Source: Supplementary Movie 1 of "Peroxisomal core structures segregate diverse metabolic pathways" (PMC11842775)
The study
The authors tag peroxisomal enzymes with fluorescent proteins in U. maydis and ask how they are distributed among and inside peroxisomes, and what determines and follows from that distribution.

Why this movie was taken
It is part of the basic description of two peroxisomal acyltransferases, Mac1 and Mac3, which help make surface-active glycolipids. Living cells express a GFP-tagged Mac protein (cyan; the text does not say whether Mac1 or Mac3 is shown here) and mCherry-SKL, a marker imported into the peroxisome lumen (magenta). Overlap looks white or pale. One merged panel, a strongly enlarged crop with large pixels. The methods describe time-lapse imaging on a Deltavision OMX microscope, deconvolved, as 500 ms time-lapse for 60 s; the file has 60 frames, so the exact interval is unsure. The drug used elsewhere to stop peroxisome movement was left out. Most such cells were grown in oleic acid medium, but this is not stated for this movie. No clock or scale bar.

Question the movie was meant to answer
Where is the cyan signal relative to the magenta signal, and does this arrangement change over the recording?

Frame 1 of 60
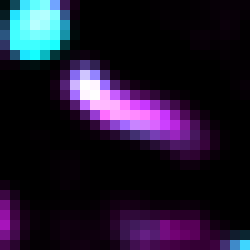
Peroxisomes in a living *U. maydis* cell import folded proteins from the cytosol, and here they carry two reporters. mCherry-SKL, with its SKL import signal, marks the lumen. Mac-GFP reports a peroxisomal acyltransferase of glycolipid synthesis; Mac1, for example, adds fatty acyl chains to the sugar backbone of mannosylerythritol lipids, a step coupled to peroxisomal β-oxidation (PMC9600162). If both proteins mixed freely in one compartment, their signals should overlap along it. The movie tests whether Mac instead holds a distinct position, and whether that position lasts.

At the start, Mac is unevenly distributed both within and between organelles. The central peroxisome is elongated and filled with mCherry-SKL, but Mac-GFP is concentrated at one end, with weaker signal along the body. Next to that end sits a rounded body very rich in Mac-GFP that also contains mCherry-SKL, dimmer than in the central peroxisome but clear. Two neighbours at the edge of the crop contain mostly mCherry-SKL, and a second Mac-rich body just shows there.

The enriched end could be a Mac domain on the membrane or in the matrix, or a small Mac-rich peroxisome touching a Mac-poor one; at this resolution one frame cannot separate these. The rounded body's mCherry-SKL makes it probably a Mac-rich peroxisome, or the Mac-rich part of one cut off by the crop. Whether the end stays enriched as the organelle moves will be informative.

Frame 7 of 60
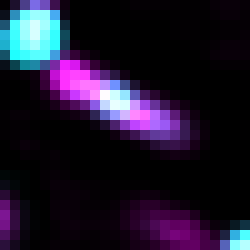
The Mac-rich region has left the end of the central peroxisome and now lies near its middle, so it is not anchored to that tip. It stayed at the end through the first five frames, then shifted inward over the last two while remaining compact. The peroxisome itself moved and straightened only slightly, and mCherry-SKL still fills the vacated end, which now abuts the rounded Mac-rich body.

Freely diffusing Mac should spread through the lumen rather than relocate as a patch. Mac is therefore probably held together in an assembly or domain that can slide within the peroxisome or along its membrane. A small Mac-rich peroxisome gliding over a Mac-poor one would look similar, and a delay between the two colour exposures could exaggerate the offset. The rounded body stays strongly enriched in Mac despite the apparent contact, with no visible mixing of contents, so touching does not show fusion.

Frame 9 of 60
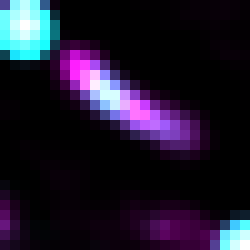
The rounded Mac-rich body and the central peroxisome part again, so their contact looks like a brief apposition of separate organelles rather than a fusion. They still touch in frame 8, then a narrow gap opens as the body shifts away and the peroxisome tip swings aside. Neither gains the other's contents: the tip stays mostly mCherry-SKL and the body stays full of Mac-GFP. The body's pale core suggests some mCherry-SKL inside it, which favours a Mac-rich peroxisome over a non-peroxisomal deposit, although GFP bleed-through could look similar.

Within the central peroxisome, the Mac patch stays compact and keeps mCherry-SKL on both sides, but it now sits somewhat closer to the tip it left, stretched slightly along the organelle's axis. Its inward shift was therefore not one-way. A cohesive Mac assembly wandering inside the peroxisome or along its membrane would probably behave like this; a small overlapping Mac-rich peroxisome remains possible.

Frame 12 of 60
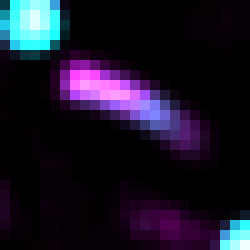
The Mac-enriched zone crosses the midpoint of the central peroxisome and becomes less sharply confined. Between frames 9 and 10 its centre jumps toward the end farther from the rounded body, then it stays in that half while weakening. By frame 12, low Mac-GFP signal also overlaps mCherry-SKL through the near half, so the far zone stands out partly because mCherry-SKL is weak there.

This qualifies my earlier picture of a patch that always stays compact: Mac may be only loosely clustered, with some molecules dispersing through the lumen or along the membrane. Alternatively, a compact assembly, or a small Mac-rich peroxisome passing over this one, has moved partly out of focus. The peroxisome also bends, so tilt could contribute to the dimming. Bleaching alone would not relocate the zone.

The rounded body keeps its strong Mac enrichment and stays separate, so this Mac difference between neighbours persists while the internal pattern changes within a few frames.

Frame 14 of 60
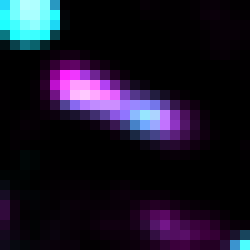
The central peroxisome again shows a distinct Mac-rich zone in its far half, so the enrichment was not lost by dispersal. Mac-GFP brightens there over two frames and draws into a tighter spot, while mCherry-SKL also strengthens at the far tip as the organelle straightens. Recovery of both reporters suggests that this half had tilted out of focus, which weakens my frame 12 suggestion of loose clustering.

Mac is not confined to that zone, however. The near half also carries Mac-GFP, but only in rough proportion to its bright mCherry-SKL, as in earlier frames when the cluster lay elsewhere. This is probably a dilute Mac pool spread through the whole organelle, looking brighter where the peroxisome is thicker or better focused, and not a second cluster. mCherry-SKL is lower at the far Mac spot than in the near half but reappears beyond it, so the Mac-rich region probably occupies or lines part of the lumen without sealing off the tip. One dense cluster within a dilute matrix or membrane pool would fit.

The Mac-rich rounded body drifts farther away, its enrichment unchanged.

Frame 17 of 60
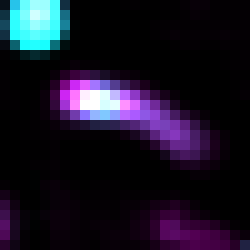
The Mac-rich zone returns across the central peroxisome, so its earlier crossing into the far half was reversible. It jumps to the middle between frames 14 and 15, stays there through frame 16, leaning toward one flank, and by frame 17 lies in the near half, just inside a tip still dominated by mCherry-SKL. As it leaves, the far half keeps mCherry-SKL with only the dilute Mac level seen along the rest of the organelle, so one mobile cluster accounts for nearly all the uneven Mac.

Back-and-forth steps with pauses fit an assembly drifting randomly in the matrix or along the membrane, perhaps pushed by the organelle's bending. Staying within the outline as it bends makes a separate Mac-rich peroxisome less likely, but doesn't exclude it. The two signals now overlap strongly, so Mac need not exclude mCherry-SKL, although blur could superimpose adjacent regions. The far half's dimming in frame 17 is probably tilt. The rounded body remains Mac-rich and separate.

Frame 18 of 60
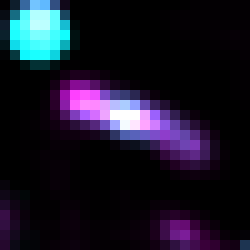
The Mac cluster reverses again, stepping from the near half of the central peroxisome back to its middle within one frame. mCherry-SKL dominates the stretch it vacated and leaves little Mac-GFP there, so most of the Mac relocates together and no trail spreads behind it. A freely soluble matrix protein would probably even out along so small an organelle within about a frame, so Mac is probably held in a cohesive assembly or membrane domain that wanders in short steps. The organelle straightens at the same time, so its bending may help push the cluster.

mCherry-SKL remains strong at the cluster, while Mac-GFP outlasts it on both flanks. This is compatible with Mac at the surrounding membrane or with a cluster spanning the lumen, but blur around a bright Mac signal would also widen it. The flank bias I noted earlier is therefore not a stable feature. The rounded Mac-rich body drifts slightly closer without touching.

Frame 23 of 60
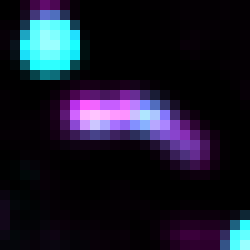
The Mac cluster in the central peroxisome keeps shifting as one unit against a dilute Mac background. It holds near the middle through frame 19, moves into the far half for frames 20 and 21, is back at the middle in frame 22, and by frame 23 sits at a bend just beyond the middle. Mac-GFP also shows near the tip facing the rounded body in frames 21 and 23, with less between, which could look like a divided pool. That near signal lies exactly where mCherry-SKL is brightest and is only slightly raised relative to it, so it is probably the dilute pool seen through a thicker or better focused part of the organelle. A small second Mac patch in frame 23 cannot be excluded.

The rounded body stays close to the tip without touching it or visibly exchanging contents. As the body moves fully into view, mCherry-SKL shows inside it and continues as a narrow strip beyond its far side. The body is therefore probably a Mac-rich part of another elongated peroxisome, or lies against one. The second Mac-rich body, at the edge of the crop since the start, shows again beside mCherry-SKL signal, so strong Mac enrichment is not unique to one organelle.

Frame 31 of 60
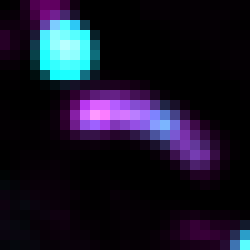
The Mac cluster stays mobile but mostly works around the bend of the central peroxisome, within its middle and far half. The main Mac-GFP zone slides past the bend by frame 26, remains in the far arm through frame 28, sharpens at the bend in frame 29, shifts back to the middle in frame 30, and is beyond the bend again in frame 31. Because it moves to both sides while the organelle stays curved, curvature probably does not pin it.

Mac-GFP in the near half varies but mostly follows mCherry-SKL there, as a dilute pool would. Frame 27 is the exception: Mac is somewhat raised just inside the near half, so part of the cluster may have spread or a small patch may have come into focus, but this lasts one frame. In frame 30 the middle brightens in both reporters, then dims, so it probably came into focus. mCherry-SKL still dominates the near tip.

The rounded body backs off, then returns almost to contact without visible transfer, with mCherry-SKL still accompanying its far side. That repeated pairing hints at attachment or a shared organelle.

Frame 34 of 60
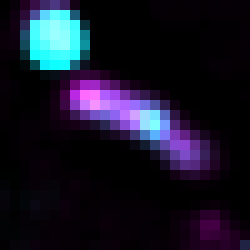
The main Mac cluster returns to the middle of the central peroxisome and sharpens instead of spreading. From beyond the bend it jumps to the near side by frame 32, then moves outward again in two similar steps, through frame 33 to just past the midpoint in frame 34 as the organelle straightens. Mac-GFP and mCherry-SKL both brighten in frame 32, so refocusing probably accounts for part of the gain.

The overlap also changes. mCherry-SKL is abundant at the cluster in frames 32 and 33, but by frame 34 it is lower at the Mac peak's outer part than on either side. A dense Mac assembly may partly displace the lumen marker; a small Mac-rich peroxisome lying between or over Mac-poor segments would look similar, and delay between exposures could shift the two signals.

The near tip remains dominated by mCherry-SKL even as it swings back almost against the rounded Mac-rich body. Their contents stay distinct, so repeated close approach has still produced no visible mixing.

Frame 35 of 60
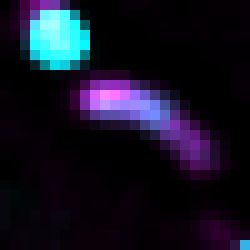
The Mac cluster at the middle of the central peroxisome loosens within one frame as the organelle bends again. Mac-GFP falls to about half at its former peak, while mCherry-SKL there falls by only about a fifth, so a simple loss of focus of the whole organelle explains this poorly. Mac now forms a broader, weaker zone from the bend into the near half, partly along the inner flank of the curve, and the far arm keeps little of it. The sharpening at frame 34 was therefore short-lived.

This revives the idea of a loosely held assembly that can spread and regather, or of Mac patches sliding along the membrane. A compact cluster moving during the exposure, or sitting above the focal plane, could also look smeared. Whether it condenses again will help decide.

The near tip, still rich in mCherry-SKL, draws back slightly from the rounded body, which keeps its strong Mac enrichment. Again, the approach ends without visible exchange.

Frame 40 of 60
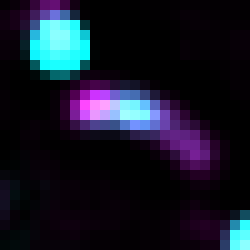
The Mac cluster regathers abruptly, so the loosening at frame 35 was temporary. For the next four frames Mac-GFP stays weak and spread out, partly along the inner flank of the bend. In frame 37 it is strongest in the near half, with a weak extension into the far arm, and in frames 38 and 39 it is nearly even from the near half to the bend. Then, within one frame, a bright, compact zone appears on the near side of the middle.

Mac-GFP there rises far more than the surrounding weak signal falls, so gathering of the visible pool alone explains this poorly. A persistent assembly probably returned to focus, perhaps after sliding along the upper or lower membrane, which favours defocus over true dispersal in my frame 35 note. The dilute Mac pool, in rough proportion to mCherry-SKL, would be what remained visible meanwhile. Because mCherry-SKL changes much less, a small Mac-rich peroxisome moving over this one remains possible.

mCherry-SKL still dominates the near tip and far arm. The tip comes closest to the rounded Mac-rich body in frame 37 and remains near it without visible mixing.

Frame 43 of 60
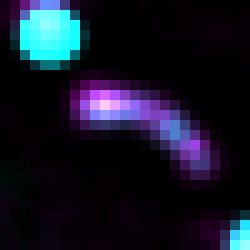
The bright Mac cluster moves on again, and Mac-GFP takes a two-zone look that one cluster plus a dilute pool can largely explain. The compact form of frame 40 lasts only that frame. In frame 41 the zone richest in Mac relative to mCherry-SKL lies just beyond the middle, in frame 42 it is weak and broad around the middle, and in frame 43 it sits beyond the bend. A second Mac-GFP maximum lies just inside the near tip throughout, but there mCherry-SKL is brightest too, and Mac rises only slightly relative to it by frame 43, with some signal along the inner flank.

The near maximum is therefore probably dilute Mac in a thicker or better focused end of the organelle. A small separate patch just inside the near half in frame 43 is possible, since focus and exposure delay both alter apparent strength. The near overlap shows that Mac and lumen marker need not occupy separate territories at this resolution.

The rounded body backs away, still Mac-rich and accompanied by mCherry-SKL on its far side, again without visible transfer to the central peroxisome.

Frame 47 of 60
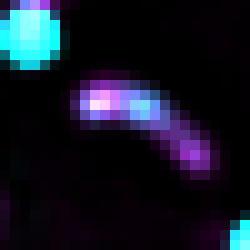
The Mac cluster sharpens and travels steadily toward the near tip, a change from its earlier back-and-forth steps. Mac-GFP is broad beyond the bend in frame 44, stronger there in frame 45, compact at the middle in frame 46 and on its near side by frame 47, advancing by a similar short distance each frame. The far arm is left with mostly mCherry-SKL. Mac-GFP at the near tip also brightens somewhat in frame 47 and reaches the tip's edge, but it still follows the bright mCherry-SKL there, so it is probably the dilute pool and not a second cluster.

Four frames of one-way drift could arise by chance in a randomly wandering assembly, or the assembly could be pushed as the organelle bends. A small Mac-rich peroxisome sliding over this one would still explain the travelling cluster. mCherry-SKL is somewhat lower at the cluster in frames 45 and 46 than where the cluster is absent at other times; dense Mac may displace lumen marker, or the peroxisome may simply be thinner there.

The rounded Mac-rich body moves off with mCherry-SKL still alongside, while the central peroxisome's Mac rearranges without contact with it.

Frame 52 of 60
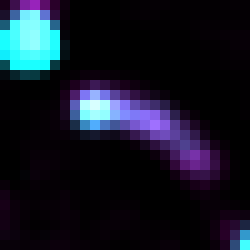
The main Mac cluster reaches the near tip of the central peroxisome, the end where Mac was concentrated at the start, so the enrichment has travelled away and come back. It creeps tipward and brightens through frame 49, then steps into the near end between frames 49 and 50. By frame 52 it is compact and reaches the tip's edge.

Until the cluster arrives, the near end shows only its usual weak Mac signal in step with mCherry-SKL, so nothing requires a second Mac pool there for the cluster to absorb. A dimmer Mac pool remains along the body.

As the cluster arrives, mCherry-SKL at the near end falls by roughly a quarter between frames 49 and 52, more than along the organelle as a whole, while a lesser mCherry-SKL maximum shows in the vacated middle. The near end remains its brightest part. A dense Mac assembly probably displaces lumen marker only partly, or lines the membrane around it. A small Mac-rich peroxisome sliding along this one is still possible, but it would have to add almost no lumen marker of its own. The rounded Mac-rich body stays separate throughout, so it didn't supply this Mac by visible fusion.

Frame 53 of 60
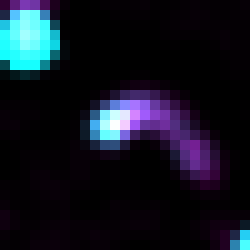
The Mac cluster stays in the near end of the central peroxisome while that end pulls back from the rounded body and curls into a hook, all within one frame. Cluster and tip move together, which favours Mac being part of this organelle, although a small Mac-rich peroxisome attached to its end would be carried along too.

Mac-GFP now forms a cap at the extreme tip, where mCherry-SKL is low, and the two overlap strongly on the cap's inner side. mCherry-SKL brightens again immediately behind the cap, recovering from its dip in frame 52, so the lumen marker is not kept far from Mac; a dense assembly probably fills or lines only the very end. Because the tip moved so quickly, a delay between exposures could exaggerate this offset.

Mac also weakens along the middle, where mCherry-SKL dims less. Some of it may have joined the cluster, but the bend could have tilted that stretch out of focus.

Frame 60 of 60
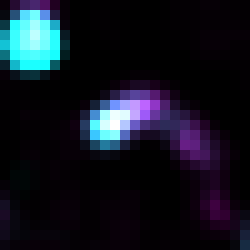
The Mac cluster ends the movie settled in the near end of the central peroxisome, its longest stay in one place. It has kept this position since frame 50 while the tip swings up and down, so it probably rides with the organelle, perhaps held by the end's membrane or simply trapped by geometry. An attached small Mac-rich peroxisome would do the same. mCherry-SKL coincides best with the cluster in frames 55 and 58, when the end is least hooked, and peaks behind it most clearly in frames 54 and 56, when the tip curls most, with smaller offsets in frames 57, 59 and 60. The cap I described at frame 53 therefore comes and goes with the swing of the tip. Fast movement between the two exposures could cause this, so it is no evidence for stable exclusion of the lumen marker.

The other end changes more. From frame 57 a faint mCherry-SKL extension with little Mac reaches beyond the far arm, toward the second Mac-rich body at the crop edge. By frame 60 mCherry-SKL looks beaded, with a dim stretch between the Mac-rich end and the far arm. The peroxisome may be stretching into a thin tubule, but a neighbour or a refocused tail could look similar, and neither fission nor a connection to that body is shown.

The rounded body remains Mac-rich and separate: differences between organelles persist while Mac moves within one.

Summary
Peroxisomes import folded enzymes and, in this fungus, house Mac acyltransferases that add acyl chains to glycolipids. Here Mac-GFP forms a concentrated, mobile cluster in the central, elongated peroxisome, against a dilute Mac signal that roughly follows mCherry-SKL along the whole organelle. The cluster begins at the near end, beside a rounded Mac-rich body (frames 1–5), moves to the middle by frame 7, and crosses into the far half by frame 10. It then wanders back and forth, on average by about 8% of the organelle's length per frame and at most by about a quarter. From frame 44 it drifts almost steadily to the near end, which it enters at frame 50 and keeps through frame 60. Apparent second Mac zones near that end (frames 14, 23, 43, 47) mostly follow the brightest mCherry-SKL, so they probably reflect the dilute pool. The rounded body also contains mCherry-SKL and stays strongly Mac-rich, with no visible mixing. Mac is probably held in a dense assembly or membrane patch; a separate small peroxisome riding on this one is less likely but not excluded. At 0.5–1 s per frame, the movie spans about 30–60 s.

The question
The movie answers this largely. Mac-GFP is concentrated in a restricted part of the mCherry-SKL-marked peroxisome, and this arrangement changes within a few frames: near end in frame 1, far half in frame 14, just beyond the bend in frame 31, beyond the bend in frame 43, near end in frame 60. mCherry-SKL is present at the cluster, usually slightly dimmer (about a tenth) than at the same place when the cluster is elsewhere, so Mac displaces the lumen marker at most partly. Overlap ranges from strong (frames 1, 17, 55, 58) to offset (frames 14, 34, 54). mCherry-SKL fades by about a third over the movie, which makes late overlap look more Mac-rich. By contrast, the rounded body's Mac enrichment persists throughout. The movie cannot tell membrane from matrix, and focus or delay between exposures may alter apparent overlap.

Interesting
First, Mac relocates as a unit with little trail (frames 17–18), stays within the outline of a bending organelle, and brings no extra lumen marker, as a dense body inside one peroxisome would. In mammalian cells the imported protein SCP2 likewise occupies only part of larger peroxisomes (PMC5016101). Most *U. maydis* peroxisomes move by ATP-dependent diffusive motion (PMC4895713), which could help shake the cluster about. I am confident of the movement and unsure whether the brief weakening in frames 35–39 is defocus or real spreading. Fast volumetric imaging with simultaneous two-colour detection, plus photobleaching half a cluster, would test this.

Second, the rounded body touches the central peroxisome briefly (frames 7–8) and comes close again (frames 31, 34, 37) without visible exchange. A narrow mCherry-SKL strip passes through it and beyond its far side. Contact may not lead to fusion, and the body may be a Mac cluster within another elongated peroxisome. I'm confident about the lack of visible exchange, less sure about that identity. Photoactivating one side, or correlative electron tomography, would test continuity.

Third, a faint, beaded, Mac-poor mCherry-SKL extension appears beyond the far arm (frames 57–60) while Mac sits at the opposite end. Division there could yield one daughter with the Mac cluster and one without, but a neighbour could look similar, so this is speculative. Longer imaging with a membrane marker, with and without fission factors, would test it.

